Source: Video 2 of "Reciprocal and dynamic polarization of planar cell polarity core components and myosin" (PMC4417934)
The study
The authors use drugs that act on actin, myosin II or microtubules, and a prickle mutant, to ask how the cytoskeleton and the core planar cell polarity proteins relate to each other in the notochord of embryos of the sea squirt Ciona. After intercalation the notochord is a single-file row of cells along the tail, and the position of the nucleus within each cell is one readout of anterior/posterior polarity.

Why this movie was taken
It is a washout experiment. An embryo was treated with cytochalasin B, which disrupts actin filaments, then moved to drug-free seawater and filmed live. Single panel, green on black. The marker is not stated for this movie; it is probably GFP driven by the notochord-specific Brachyury promoter, used in the paper to show nuclei, but this is unsure. The movie covers 28 min, starting about 10 min after removal from the drug; 14 frames, so about 2 min apart. The exact stage, embryo orientation and scale are not given.

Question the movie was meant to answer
What happens, if anything, to the position and shape of the notochord nuclei after cytochalasin B is removed?

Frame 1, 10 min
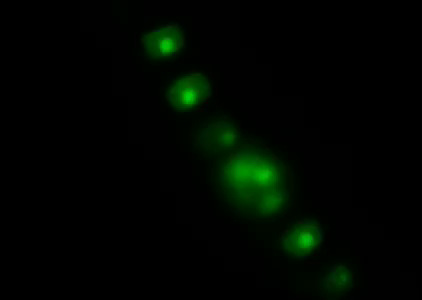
The notochord of the Ciona tail is a single file of cells that stiffens the body axis, and here it is about 10 min into recovery from actin disruption. The reporter, probably Brachyury-driven GFP, fills each labelled cell faintly and its nucleus more strongly, so both outlines can be read. Dark stretches in the row may be cells that did not inherit the transgene, since expression in electroporated embryos is usually mosaic.

In undisturbed Ciona embryos, most notochord nuclei come to lie against the posterior side of their cell, a polarity that depends on core planar polarity proteins such as Prickle. Cytochalasin B blocks actin filament growth, so washing it out tests whether rebuilt actin, probably with myosin II, can move or reshape nuclei.

At this moment the nuclei are compact and roughly round, and none is clearly flattened against a cell end. In the two cells at one end of the row, they sit modestly off-centre toward the neighbours farther along; in others the offset is more sideways. The middle cells overlap out of focus, so their nuclei are uncertain. The cell bodies look rounded, consistent with weakened cortical actin, but no pre-drug frame confirms this. Without a known head-tail direction, I cannot call any offset posterior.

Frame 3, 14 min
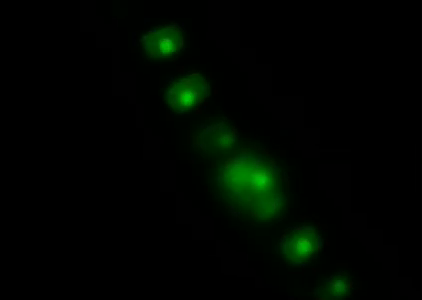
The nuclei have not clearly repositioned inside their cells in these 4 min; the row itself is moving, and each nucleus rides along with its own cell. The end cell that started with a well-resolved nucleus hardly shifts, but displacement grows cell by cell toward the opposite end. Most of that movement is sideways to the row, so the tail is mainly swinging or bending, with at most a slight lengthening. Recovering contractility in the notochord or surrounding tissue could cause this, but so could passive relaxation or drift of the embryo.

In the clearest cells the nuclei stay compact and keep roughly the same off-centre positions, with no flattening against a cell end. The nucleus of the last cell at the far end now stands out, probably because that cell moved into focus. If actin is reassembling by now, it has not yet visibly pushed or reshaped these nuclei.

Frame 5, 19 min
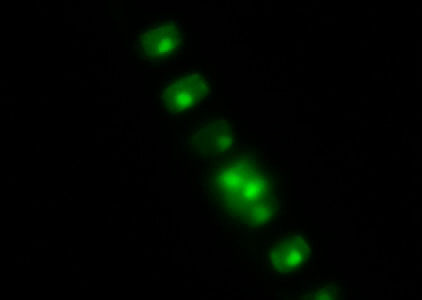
The first sign of nuclei responding appears here, probably as recovering actin and myosin tension restores force within the notochord cells. The second-to-last cell is clearest: its nucleus was nearly central at 14 and 16 min, but by 19 min lies closer to the side facing the last cell. In the cell at the opposite end, the nucleus has become oval, its long axis running across the row, as if beginning to flatten against the end facing its neighbour. These nuclei are biased toward the same end of the row, as a shared planar polarity cue would predict, though whether that end is posterior remains unknown.

Cell outlines are more angular, which could reflect returning cortical tension. However, focus sharpened abruptly after 16 min, also resolving three nuclei in the middle group, so the earlier roundness was probably partly blur and the nuclear shifts remain tentative. The row keeps swinging sideways, most at the far end.

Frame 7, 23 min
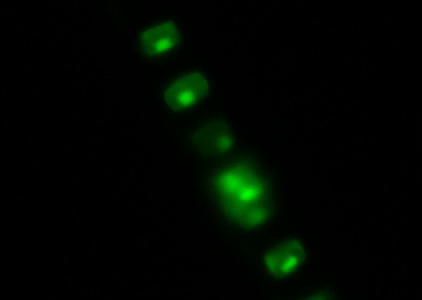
The notochord cells now seem to be pressing their nuclei against one end, which strengthens the tentative shift noted at 19 min. In the second-to-last cell, the nucleus goes from a slightly oval blob to a narrow bar between 19 and 23 min, lying across the row near the side facing the last cell. It narrows progressively while the cell outline stays much the same, so defocus alone is unlikely, though a disc-shaped nucleus turning edge-on remains possible. The brightest middle nucleus also becomes broader across the row, and the first cell's oval nucleus flattens further toward its neighbour.

Rebuilt actin, probably with myosin II, could be pulling or squeezing each nucleus against that end, with planar polarity choosing the side. This movie shows neither the filaments nor the force. Recovery is uneven: the second cell's nucleus stays round, and the dim third cell's remains offset sideways. The row's continued swing does not explain changes within individual cells.

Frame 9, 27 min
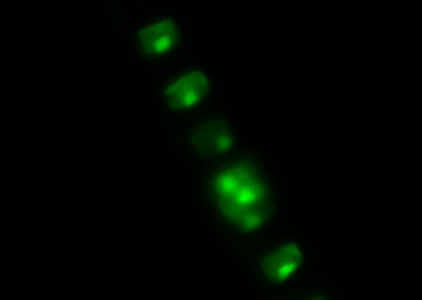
The notochord cells are still driving their nuclei toward the same end of the row, and the second cell now joins in clearly. Its nucleus begins to advance by 25 min and by 27 min has gone from about 69% to 75% of the way along its cell, with only a small sideways component. It stays roughly round while it moves, so this cell repositions its nucleus without yet flattening it. One corner of the cell sharpens, perhaps from uneven cortical tension.

In the second-to-last cell the nucleus also advances farther than its cell does. It is a thin bar at 25 min, but by 27 min a thicker wedge with its flatter face along the side nearest the last cell. Recovering actomyosin is probably seating it there, although a tilting disc-shaped nucleus could change profile too. The first cell's nucleus holds its place and oval shape, so the progressive flattening I noted at 23 min has not continued; the third cell's remains offset sideways.

The notochord as a whole has also changed. The row, bent by about 11 degrees through 16 min, is now straight, and the first and second-to-last cells are about 6% farther apart along it than at 10 min. Notochords treated with other actin or myosin inhibitors fail to elongate (PMC3913557), so returning contractility could contribute, but unbending tissue or tilt into the focal plane could look the same.

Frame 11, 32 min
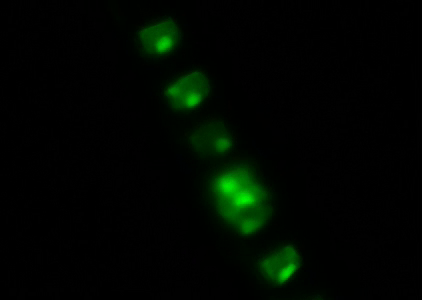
The notochord nuclei are settling against the end of the row they have been moving toward, with little sign of retreat. In the second-to-last cell, the wedge seen at 27 min lengthens into a bar by 32 min, its long axis turned to follow the adjoining cell face. This nucleus advances along the row farther than its cell does, while lagging behind the cell's sideways drift, so it ends up closer to that face. Rebuilt actomyosin is probably holding and flattening it there, though a tilting disc remains possible.

The second cell's nucleus keeps moving within its cell, reaching nearly four-fifths of the way toward that end, but stays compact rather than flat, and the first cell's becomes a little rounder. Position can therefore recover without flattening. The last of the middle nuclei lies close to the group's far edge and has slid mostly sideways along it, although overlap makes this uncertain. The third cell's nucleus hardly changes. The second cell's corner grows more pointed and brighter, perhaps from local cortical tension or cytoplasm gathering there.

The row itself has almost stopped straightening and lengthening, so nuclear movement in the second cell continues after most of the tissue movement has ended.

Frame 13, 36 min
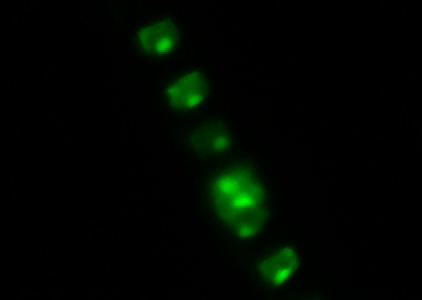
The notochord cells are keeping their nuclei at the same end of the row, but position now looks more stable than shape. In the second-to-last cell, the nucleus remains a narrow bar at 34 min, then looks shorter and thicker by 36 min without leaving the face it lies along. Tension there may be fluctuating, or a disc-shaped nucleus may be tilting; this weakens my idea of steady flattening.

The second cell now resembles its flatter neighbours. Its nucleus starts to lengthen across the row at 34 min and is oblong by 36 min, lying along the cell face on that side, so here repositioning came before flattening. The brightest middle nucleus shows a flat face toward the same end, its long axis across the row. The last middle nucleus moves mostly with its cell's edge, and the first and third change little. Restored actomyosin probably holds nuclei there, with each cell recovering at its own pace.

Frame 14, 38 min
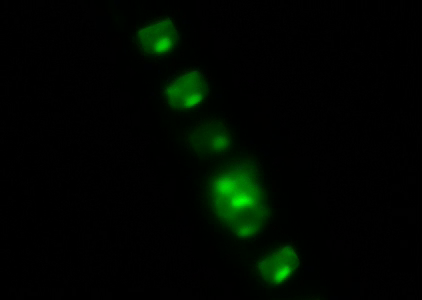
The notochord cells are holding their nuclei at the same end of the row, and flattening is spreading to more of them. The second cell's nucleus, oblong at 36 min, is now a longer bar along its cell face. The first cell's nucleus becomes slightly more oval, and the last middle nucleus looks thinner along the group's edge, although that group is blurred. The brightest middle nucleus keeps its flat face, and the second-to-last cell's remains a bar. The third cell's nucleus and the roundish first middle one still do not fit the pattern.

Over 28 min the three clearest nuclei, in the first, second and second-to-last cells, went from about 60-65% to 76-83% of the way toward one end, and flattened at different times. Rebuilt actomyosin probably supplies the force. The shared direction suggests that polarity information survived the drug or returned quickly, though neither is imaged here; the slight bias already present at 10 min could also have set the direction. In the paper's companion movie, filmed with the drug present, the clearest nucleus instead drifts away from the end of its cell nearer the narrowing tail tip. That contrast makes a washout effect more likely, but without a known head-tail axis here the end cannot be called posterior from this movie.

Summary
The Ciona notochord is a single file of cells. Each cell normally holds its nucleus toward one end of the body axis, a position aligned by planar polarity proteins. After cytochalasin B is removed, actin can reassemble and, probably with myosin II, exert force again. At 10 min the nuclei were compact and roundish, though the first two cells' nuclei were already modestly biased toward one end. Through 14 min they mainly rode along as the row swung sideways. By 19 min the second-to-last cell's nucleus had shifted toward that same end and the first cell's had become oval, although sharper focus exaggerates the change. From 23 to 32 min the second-to-last cell's nucleus became a bar along its end face, with some fluctuation. The second cell's nucleus moved clearly along its cell from about 25 min and flattened from 34 to 38 min. By 38 min the brightest middle nucleus also lay across the row. Cells thus responded at different times but mostly in one direction, and their outlines became more angular. Meanwhile the row, bent by about 11 degrees, straightened between 16 and 27 min, and the labelled cells spread about 7% farther apart along it over the movie.

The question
After washout, most readable nuclei move to, or stay near, the same end of their cells, and several flatten there. The three clearest, in the first, second and second-to-last cells, go from 64%, 64% and 59% of the way along their cells to 76%, 83% and 77%. The second-to-last cell shows it best: its nucleus is compact and nearly central at 10 min, shifted at 19 min, and a bar along the end face at 32 and 38 min. The third cell's nucleus stays mainly sideways, and the first middle nucleus stays roundish. The movie answers the descriptive question clearly for a few cells but only partly for the row. In the paper's companion movie, with the drug present, the clearest nucleus drifts the other way, from 30% to 39% of the cell length away from the end nearer the narrowing tail tip. That supports an effect of washout, but it is a different embryo, and this movie does not identify the posterior end or show filaments, so the cause remains inferred.

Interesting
First, nuclear position and shape can separate. The second cell's nucleus shifted before flattening, and the second-to-last cell's bar fluctuated without leaving its face. Positioning and compression may need different forces. Confidence is moderate, because a disc-shaped nucleus could tilt. Imaging labelled nuclei and actin in three dimensions, with myosin inhibited after washout, would test this.

Second, responses are staggered, yet cells on both sides of the dark gap move nuclei in the same direction. Polarity may be shared along the tissue while each cell recovers force at its own pace, or the slight bias left at 10 min may simply have grown. I am fairly sure of the timing, less so of the cause. Washout in prickle mutants, with polarity proteins imaged, should show whether nuclei still move but in mixed directions.

Third, the first cell's face opposite its nucleus straightens, and the second cell's corner sharpens and brightens by 32 min. Cortical tension may recover unevenly. Confidence is low, because focus improved. Laser cuts of opposing faces, with myosin imaged, could test it.

